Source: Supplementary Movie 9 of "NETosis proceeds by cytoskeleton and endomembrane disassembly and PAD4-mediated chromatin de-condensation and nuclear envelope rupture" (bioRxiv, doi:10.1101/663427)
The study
The authors film human and mouse blood neutrophils and neutrophil-like dHL-60 cells, with organelles and cytoskeleton fluorescently labelled, after stimuli that induce NETosis, the process by which neutrophils release their DNA as extracellular traps.

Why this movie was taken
It is part of the description of the cytoskeleton in human blood neutrophils (Hm PMN), plated on uncoated glass. There are two columns, apparently different cells: left, stained with SiR-Actin (actin filaments); right, stained with SiR-Tubulin (microtubules). Top row is DIC; bottom row is the far-red dye in greyscale, by spinning-disk confocal. The focal plane is the coverslip-cell interface (Z = 0 µm). Ionomycin (4 µM, a calcium ionophore) is added when the "+Ionomycin" label appears. Images are 2 min apart; the printed clock runs from -12 to 106 min. Its zero is a cell event scored by the authors, not the moment of ionomycin addition. No DNA marker is shown. Scale bars 10 µm.

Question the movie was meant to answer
What happens, if anything, to the actin and microtubule labels and to the cell's appearance after ionomycin, and when?

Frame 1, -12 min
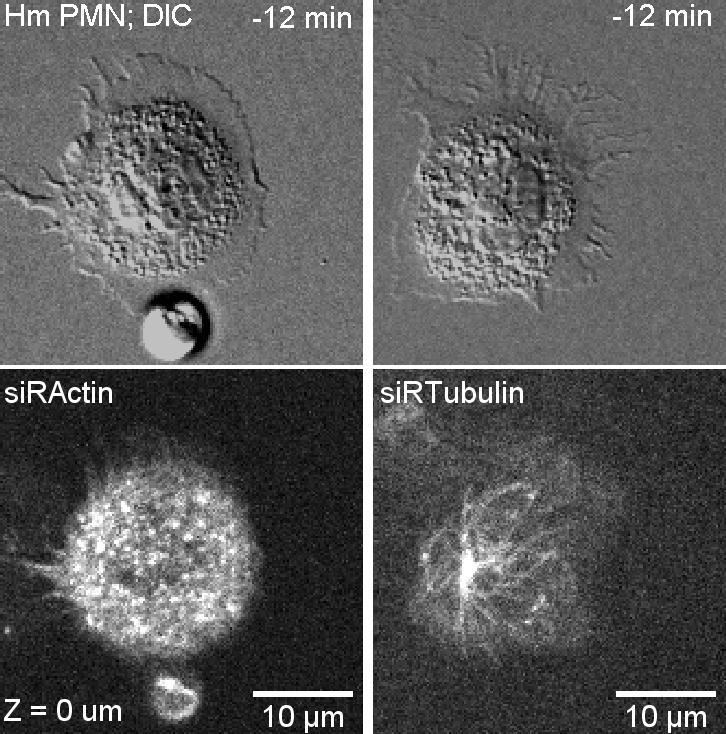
Two human neutrophils have settled on glass and flattened into resting-but-adherent cells, with their motile machinery still intact. Each has a granule-packed body about 15-20 µm across, with smoother areas inside that are probably nuclear lobes, surrounded by a thin, organelle-free skirt of lamella and fine fibres anchored to the glass.

In the left cell, SiR-Actin marks dense puncta across the ventral cortex and a filament-rich tail extending to one side. The puncta are probably small adhesive or podosome-like actin clusters. The thin lamella is much dimmer. In the right cell, SiR-Tubulin shows microtubules radiating from one bright focus, almost certainly the centrosome, which organises transport and cell polarity. The small rounded body beside the left cell also binds SiR-Actin and may be a cell fragment or another blood cell.

Normally, actin turnover drives spreading and crawling, while microtubules position organelles. Ionomycin will flood the cytosol with calcium, which in other work activates PAD4, the enzyme that citrullinates histones and promotes chromatin decondensation, along with calcium-dependent proteases and actin-severing proteins. The experiment asks whether, and in what order, these two networks and the cell's architecture then change. No ionomycin label is present yet, so this is the baseline.

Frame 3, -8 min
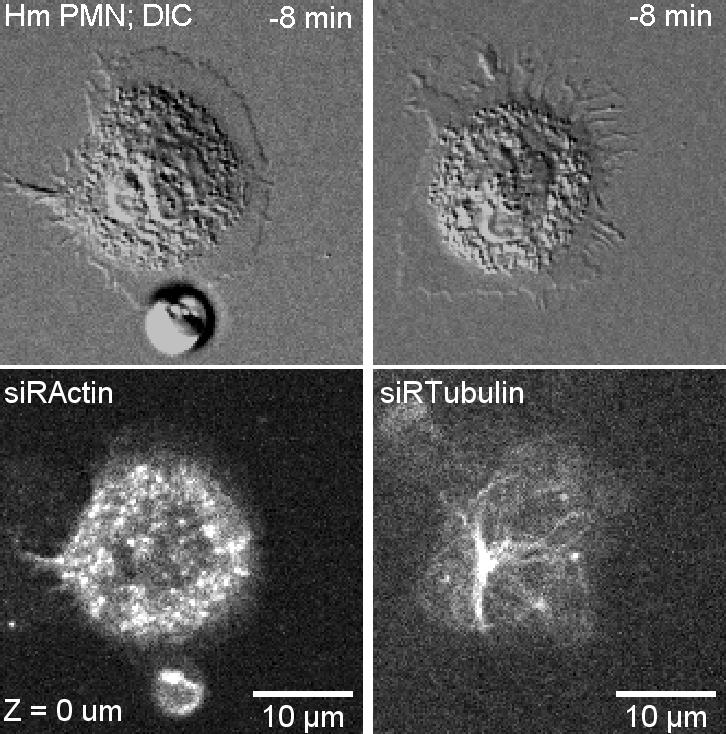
Both neutrophils are still remodelling their cytoskeletons without ionomycin, so this is live baseline turnover, not a response to calcium. In the left cell, the SiR-Actin puncta form a new pattern every 2 min while the overall footprint stays similar. This suggests that small actin clusters assemble and disassemble within minutes, as podosome-like contacts do in other leukocytes. Actin is now sparser under the cell centre and denser around it. Because this central thinning is clear only in the latest frame, it could be passing reorganisation or a slight lift of the ventral membrane.

In the right cell, the granule-packed body has shifted about 1-2 µm, leaving a wider strip of thin lamella along the side it is leaving. The centrosome moves with it, and microtubules regrow or swing into new paths, some now gathered into thick bundles. The smooth regions, probably nuclear lobes, also change shape and position, consistent with a pliable, still-lobed nucleus being moved by a working cytoskeleton.

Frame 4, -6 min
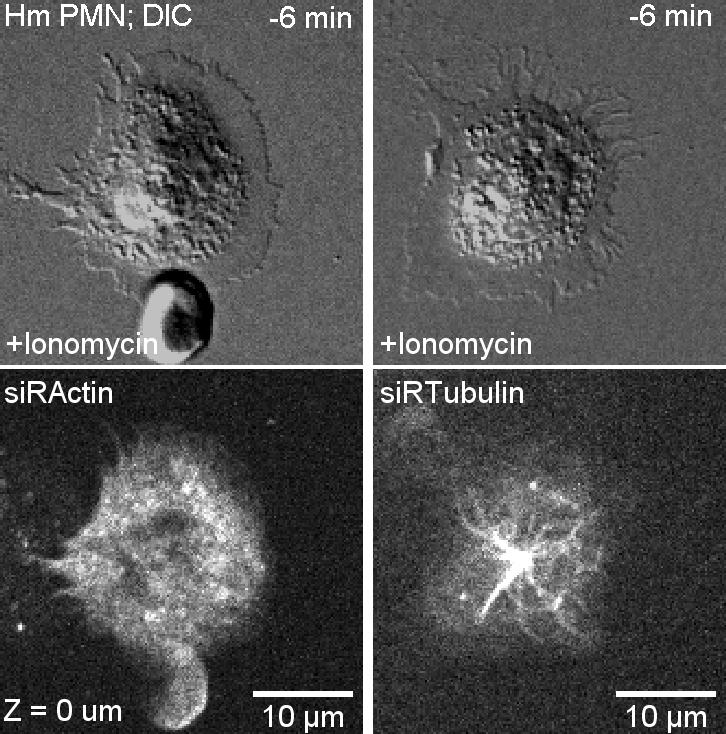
Within at most 2 min of ionomycin, the left neutrophil's ventral actin changes from discrete bright clusters to a hazier mesh with dark gaps near its centre, while its lamella and tail stay attached. Calcium influx probably favours filament severing by proteins such as gelsolin and loss of small adhesive clusters. A slight lift or focus shift after drug addition could also blur puncta, so one frame cannot settle it. Total actin loss is not evident.

The small neighbouring body, ringed by SiR-Actin, elongates, shows a dished face and touches the neutrophil. Its size and dished shape suggest a red blood cell tipped or deformed as ionomycin was added, though a direct calcium effect on its shape is possible.

In the right neutrophil, microtubules remain intact. The centrosome moves about 3 µm toward the cell middle and its aster looks brighter, perhaps partly because it lies nearer the focal plane. The granule-packed body keeps shifting the same way, leaving more bare lamella behind. Because this drift began before ionomycin, it cannot be credited to calcium.

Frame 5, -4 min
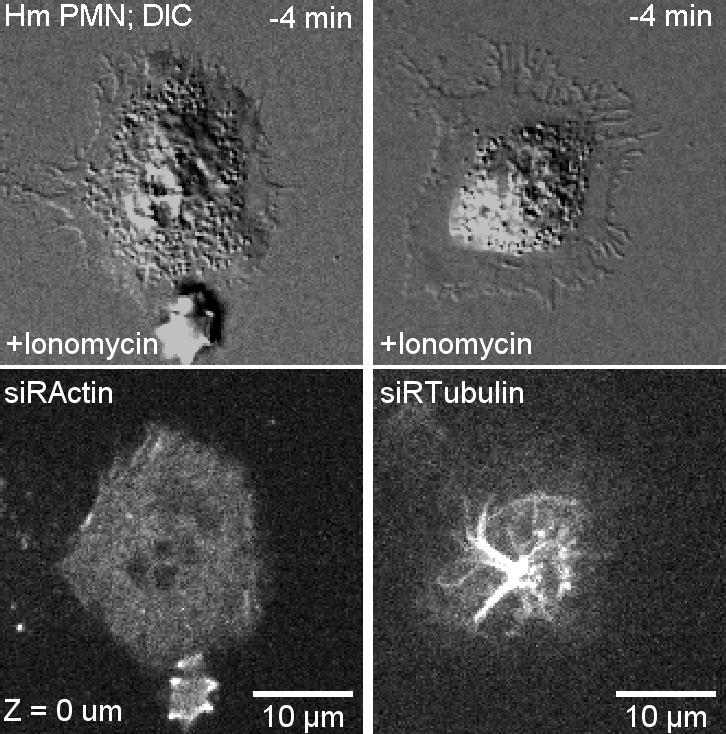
The left neutrophil is now rapidly losing its ventral actin clusters, two to four minutes after ionomycin. The SiR-Actin puncta give way to a dim, even haze, with thin filament bundles along newly straightened edges and small gaps under smooth central areas, perhaps nuclear lobes or vacuoles. Those crisp bundles argue against simple defocus and favour calcium-driven severing, probably by gelsolin, with residual actin under tension. Surface fibres persist outside the shrunken actin area.

In the right neutrophil, the granule-packed body draws in from roughly 16-17 to 13-14 µm and gains straight sides, exposing lamella whose outer footprint hardly moves. Calcium-activated myosin II could drive this. Microtubules persist as thick arms from the centrosome, some curving along the body's margin.

The neighbouring red cell becomes a spiky star with SiR-Actin-rich points. Crenation is a known effect of calcium ionophores, and in other work red cells beside human neutrophils show actin bundles 5-10 min after ionomycin (PMC7502743).

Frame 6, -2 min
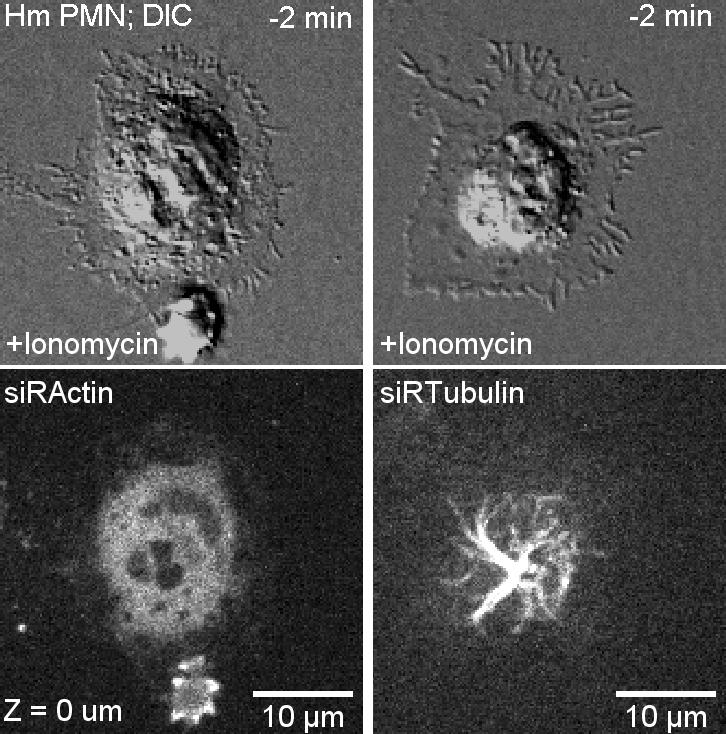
Both neutrophils are now pulling their cell bodies into rounded mounds, and the left cell has lost its remaining organised ventral actin. Its SiR-Actin area shrinks in 2 min from an angular sheet of about 21 × 25 µm to an oval of about 14 × 18 µm. The edge bundles vanish, leaving brighter, diffuse signal. Since clusters and bundles are gone, this probably reflects thicker cytoplasm holding short filaments or dye in the optical section, rather than new actin networks. Rounded and curved regions that exclude the label sharpen; some are probably vacuoles, others nuclear lobes near the glass.

The membrane left on the glass around the left cell starts to roughen into small beads, the first sign that its flattened margin is vesiculating as the actin beneath it is lost. Around the right cell it is still mostly fine retraction fibres, so the bodies retract faster than their attachments release. The right body rounds to about 12 µm wide, yet its centrosome and thick microtubule arms persist, with finer curved microtubules bending within the smaller body. Microtubules thus outlast ventral actin, judging across two different cells. Granule texture coarsens in both, from degranulation or simply from the bodies rising out of focus.

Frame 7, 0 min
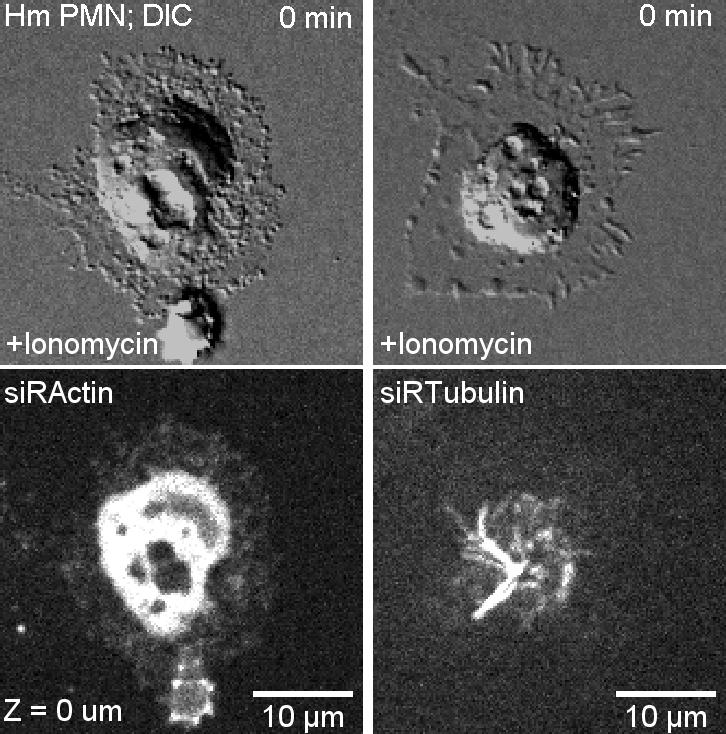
Six to eight minutes after ionomycin, the left neutrophil's whole flattened margin has broken into a field of small beads, which are probably plasma-membrane microvesicles. The authors' group elsewhere defines time 0 as this shedding of microvesicles, the first event visible in DIC (PMC7502743), which fits the zero of this clock. The right cell's margin lags, still mostly retraction fibres with a few low swellings.

The left cell's SiR-Actin signal jumps to near saturation in 2 min while the body shrinks only slightly, so thicker cytoplasm alone cannot explain it. The neighbouring red cell does not brighten, which argues against a detector or display change. No clusters, bundles or mesh reappear. Phalloidin staining of fixed human neutrophils falls after ionomycin (PMC7502743), so a burst of filaments is less likely than greater entry or retention of dye, and brightness here does not measure intact networks. The central label-free regions enlarge and partly merge beneath a smooth domed area. They are probably fusing vacuoles, since a similar smooth cavity in this study's DNA-stained human neutrophil holds no DNA, though rounding nuclear lobes remain possible.

In the right cell, microtubules are now disassembling: fine arms vanish or break into short pieces, and the thick arms thin, though the centrosome remains. Smooth rounded bulges appear in its body.

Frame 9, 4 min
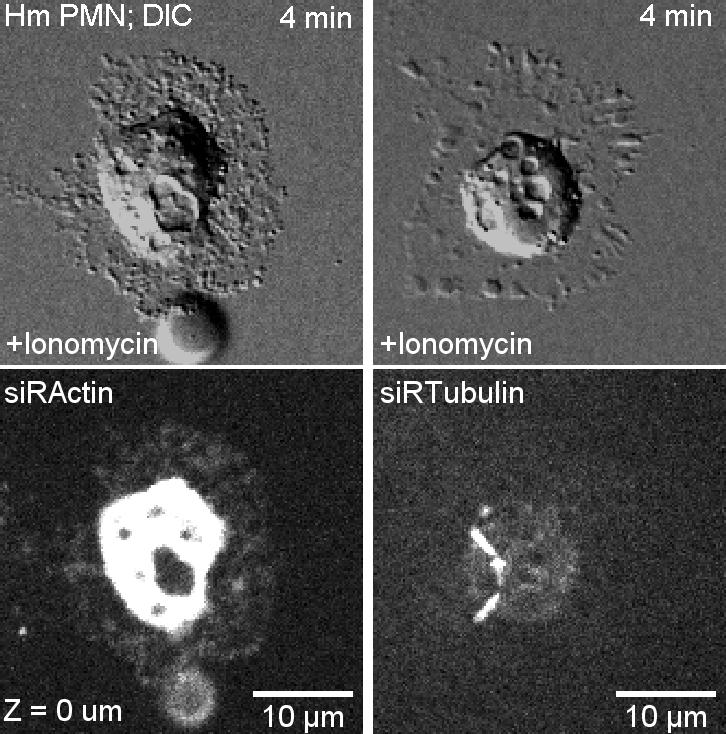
Eight to twelve minutes after ionomycin, the right neutrophil has lost almost its whole microtubule array. Fine arms are largely gone by 2 min; by 4 min little more than the centrosome and two straight rods, each about 3 µm long, remain above a dim haze. Calcium can destabilise microtubules directly or through calmodulin; the surviving rods are probably stabilised bundles, helped perhaps by SiR-Tubulin's taxane-derived ligand. The centrosome shifts about 1.5 µm toward the body's edge beside several sharply rounded bulges, probably vacuoles. This cell's retraction fibres now begin to bead, a few minutes after the left cell's margin did.

In the left neutrophil, SiR-Actin spreads through the dimmer crescent and saturates, so further gain is unreadable. Its central label-free regions fuse into one of about 15 µm², which matches a crisply outlined lobulated body. Formation by merging of rounded gaps suggests a vacuole, though a nucleus losing its lobes cannot be excluded without a DNA marker. The smaller gaps shrink or persist.

The red cell's spikes blunt by 2 min, although SiR-Actin points remain on its rim, and by 4 min it is a smooth, still strongly refractile sphere with an even rim of label. It has probably swollen but kept its haemoglobin. Lamellar remnants stay attached around both neutrophils.

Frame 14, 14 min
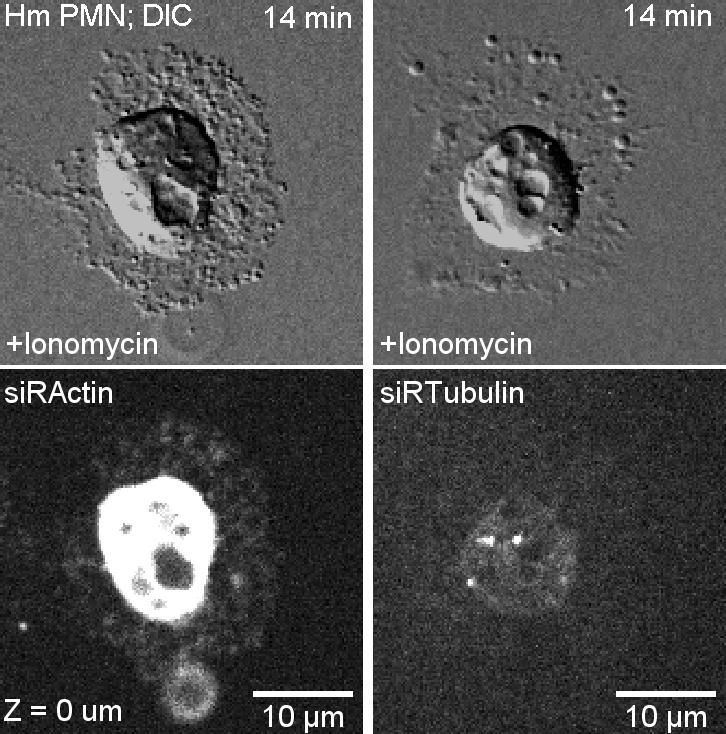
The right neutrophil finishes dismantling its microtubules. The two remaining rods shorten and fragment, the lower one fading from about 10 min, and by 14 min only three small puncta remain. One is probably the centrosome, now about 3 µm further inward, though its identity is less certain without an aster. Even bundled, drug-bound microtubules are not spared, so depolymerisation, perhaps aided by calpain, continues well beyond the first calcium response. Retraction fibres around this cell round into vesicles of about 1 µm, probably because membrane without cytoskeletal support beads up. Its internal bulges become fewer and broader, as merging vacuoles would.

The left neutrophil smooths its outline and loses surface granularity, consistent with a slack cortex and degranulation; its saturated SiR-Actin hides further gain. Its large label-free body persists but rounds and shrinks slightly, from about 15 to 13 µm².

The red cell lyses between 4 and 6 min: DIC contrast vanishes as haemoglobin escapes, but SiR-Actin remains as a ghost, probably its spectrin-actin skeleton. The saturated neutrophil beside it shows no such abrupt loss.

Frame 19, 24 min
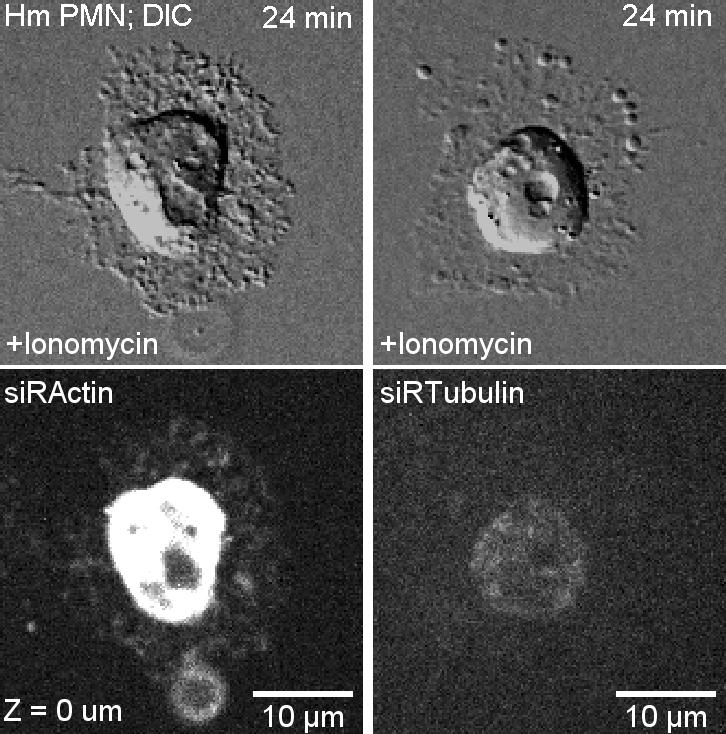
The right neutrophil now loses its last visible microtubule organisation, roughly 26-30 minutes after ionomycin. Its three SiR-Tubulin puncta drop to two at 16 min and one at 18 min. The last, the best centrosome candidate, is still bright at 20 min but gone by 22 min, leaving only dim haze. So abrupt a loss could be disassembly of its remaining tubulin polymer or movement out of the thin optical section, so the centrosome itself need not be destroyed.

Internal compartments keep consolidating. The right cell's several bulges reduce to one main rounded body with a smaller one against it, most likely vacuoles fusing or collapsing. The left cell's lobulated body still has a visible outline in DIC, and the matching label-free gap shrinks slowly, to about 11 µm². A steady loss of area fits a draining vacuole better than a swelling nucleus; without a DNA marker, the state of the chromatin itself stays unknown.

Saturated SiR-Actin persists, confined to the body. Its outline gains a small shoulder, while the adherent remnants remain largely in place and the left cell's beads coarsen.

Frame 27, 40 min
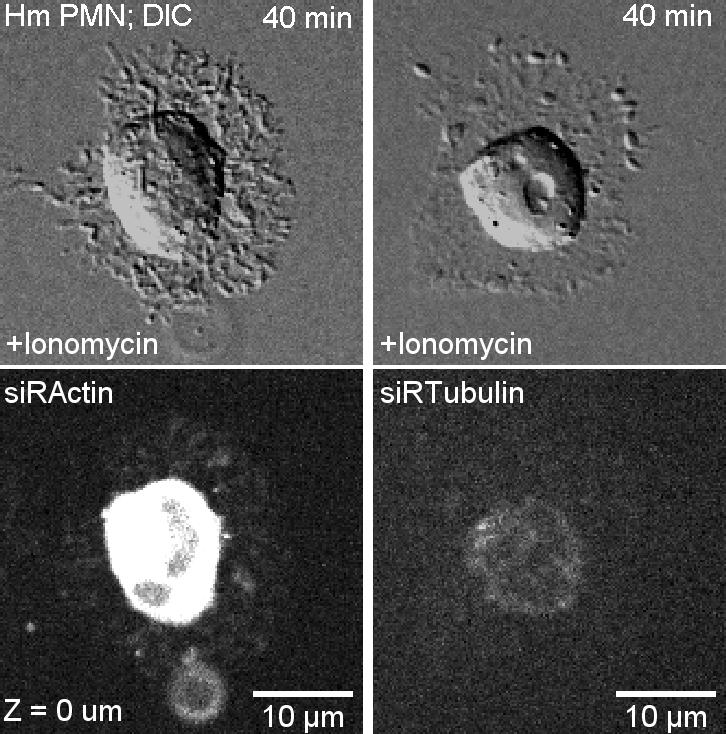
About 30-46 minutes after ionomycin, the left neutrophil's large internal cavity collapses. Its DIC outline fades from 28 min and is gone by 32-34 min, while the matching gap in SiR-Actin falls from about 11 to under 1 µm², fastest from 28 to 38 min. Labelled cytoplasm fills the space, leaving a faint mottled crescent and a lower gap that widens. Such coordinated loss fits a vacuole emptying or fusing away, as a DNA-free cavity does in this study's DNA-stained human neutrophil; a nucleus lifting off the focal plane is the main alternative. The cell neither bursts nor changes outline much.

The right cell's small bulges disappear, leaving one round compartment about 3-4 µm across, probably the last vacuole. Its SiR-Tubulin haze shifts toward the rim, and a label-poor central zone grows from roughly 10 to 25 µm² while the body's footprint stays constant. A nucleus spreading toward the glass as chromatin loosens could displace tubulin in this way, though loss of cytosol from the middle would look similar. From about 34 min its body becomes angular, one corner bulging by roughly 1 µm, probably a soft body sagging along remaining tethers; faint SiR-Tubulin gathers there without rebuilding microtubules. Around both cells, beaded remnants become elongated ridges or flattened blebs.

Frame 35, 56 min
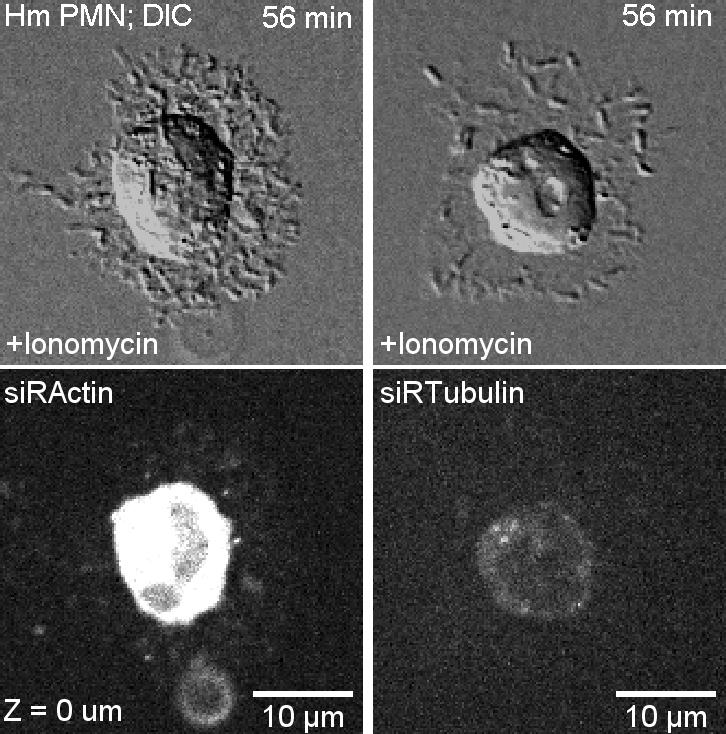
Roughly 46-64 minutes after ionomycin, both neutrophils sit in a near-static, collapsed state, with neither spreading nor network repair. In the left cell, SiR-Actin stays saturated over most of a body of almost unchanged outline until about 52 min; the first scattered dim pixels then appear, the start of a slow loss. The crescent beneath its centre looks slightly broader and more continuous by 56 min, while the lower gap persists. Fading of saturation could unmask the crescent's true edges, so this need not mean that a nucleus or vacuole is settling against the glass.

In the right cell, SiR-Tubulin is displaced further to the rim. The label-poor centre widens from roughly 27 to 38 µm² and drops to about 60% of rim brightness, with no gain in footprint, consistent with a nucleus expanding within a collapsed body. Thinning of the central cytoplasm is an alternative. Small puncta near the former corner brighten around 44-48 min, then dim but persist without growing an aster; they are probably tubulin aggregates or a centrosomal remnant. That corner blunts and the margin becomes finely scalloped, as expected of membrane with little cortical support. Its rounded compartment remains. The adherent remnants draw out into short, sharper rods, while the body shows no rupture.

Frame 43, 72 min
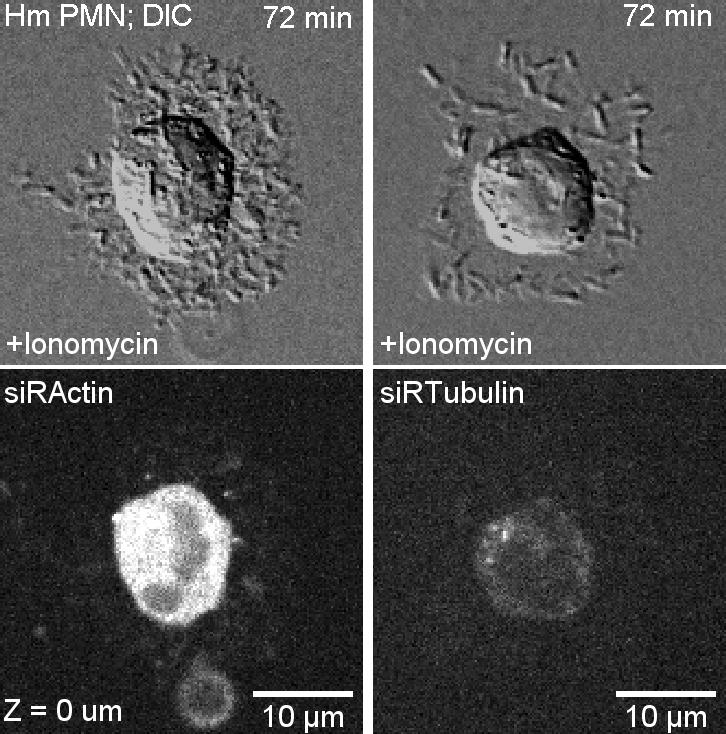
About 62-80 minutes after ionomycin, the left neutrophil's loss of SiR-Actin becomes obvious. Saturated pixels fall from about half the body to 15-20% by 72 min as dim speckles spread, without any filaments, clusters or cortical rim emerging. The label-excluding gaps do not brighten in return, so the label is probably not moving into them; short filaments may be slowly disassembling, or dye and actin leaking through a permeable membrane. Photobleaching also contributes, because the red-cell ghost and the membrane remnants have been fading steadily since soon after ionomycin. Saturation could have hidden an earlier start to the body's decline. The crescent gap now almost reaches the lower one, but fading saturation can unmask its true edges, so this need not mean real spreading.

In the right neutrophil, the crisp rounded compartment blurs into the body from about 64 min and is gone by 72 min, probably the last vacuole collapsing, while the upper margin forms a ridge. SiR-Tubulin puncta stay clustered along one rim without growing microtubules, and the label-poor centre persists. Both outlines and the adherent rods hold their positions, and neither body visibly ruptures.

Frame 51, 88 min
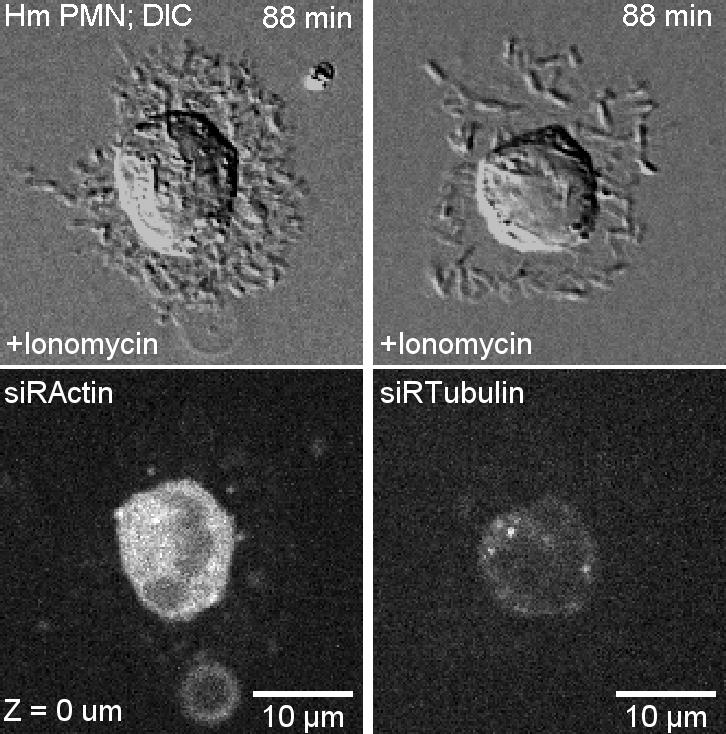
The left neutrophil keeps losing SiR-Actin gradually, about 78-96 minutes after ionomycin. Its body drops from partly saturated to a grainy mid-level haze over 16 min, losing roughly a quarter of its measured mean signal with an almost unchanged outline. The slow, even loss argues against sudden emptying of its contents. The red-cell ghost fades by about half that proportion over the same time, so photobleaching accounts for part of the loss. Gradual filament disassembly, or actin and dye seeping through a permeable membrane, could account for the rest.

With saturation lifted, no hidden bundles or mesh appear, so the earlier brightness was probably diffuse, disordered actin; the exception is a bright point at the body's shoulder, perhaps actin held at a tether. The crescent and lower gap stay distinguishable and do not brighten as the surroundings fade, giving no sign of label entering them.

In the right neutrophil, SiR-Tubulin puncta persist along one rim, and another from about 78 min marks the opposite edge, none growing microtubules; these are probably stable tubulin aggregates. Both bodies and their adherent remnants stay in place, without visible rupture.

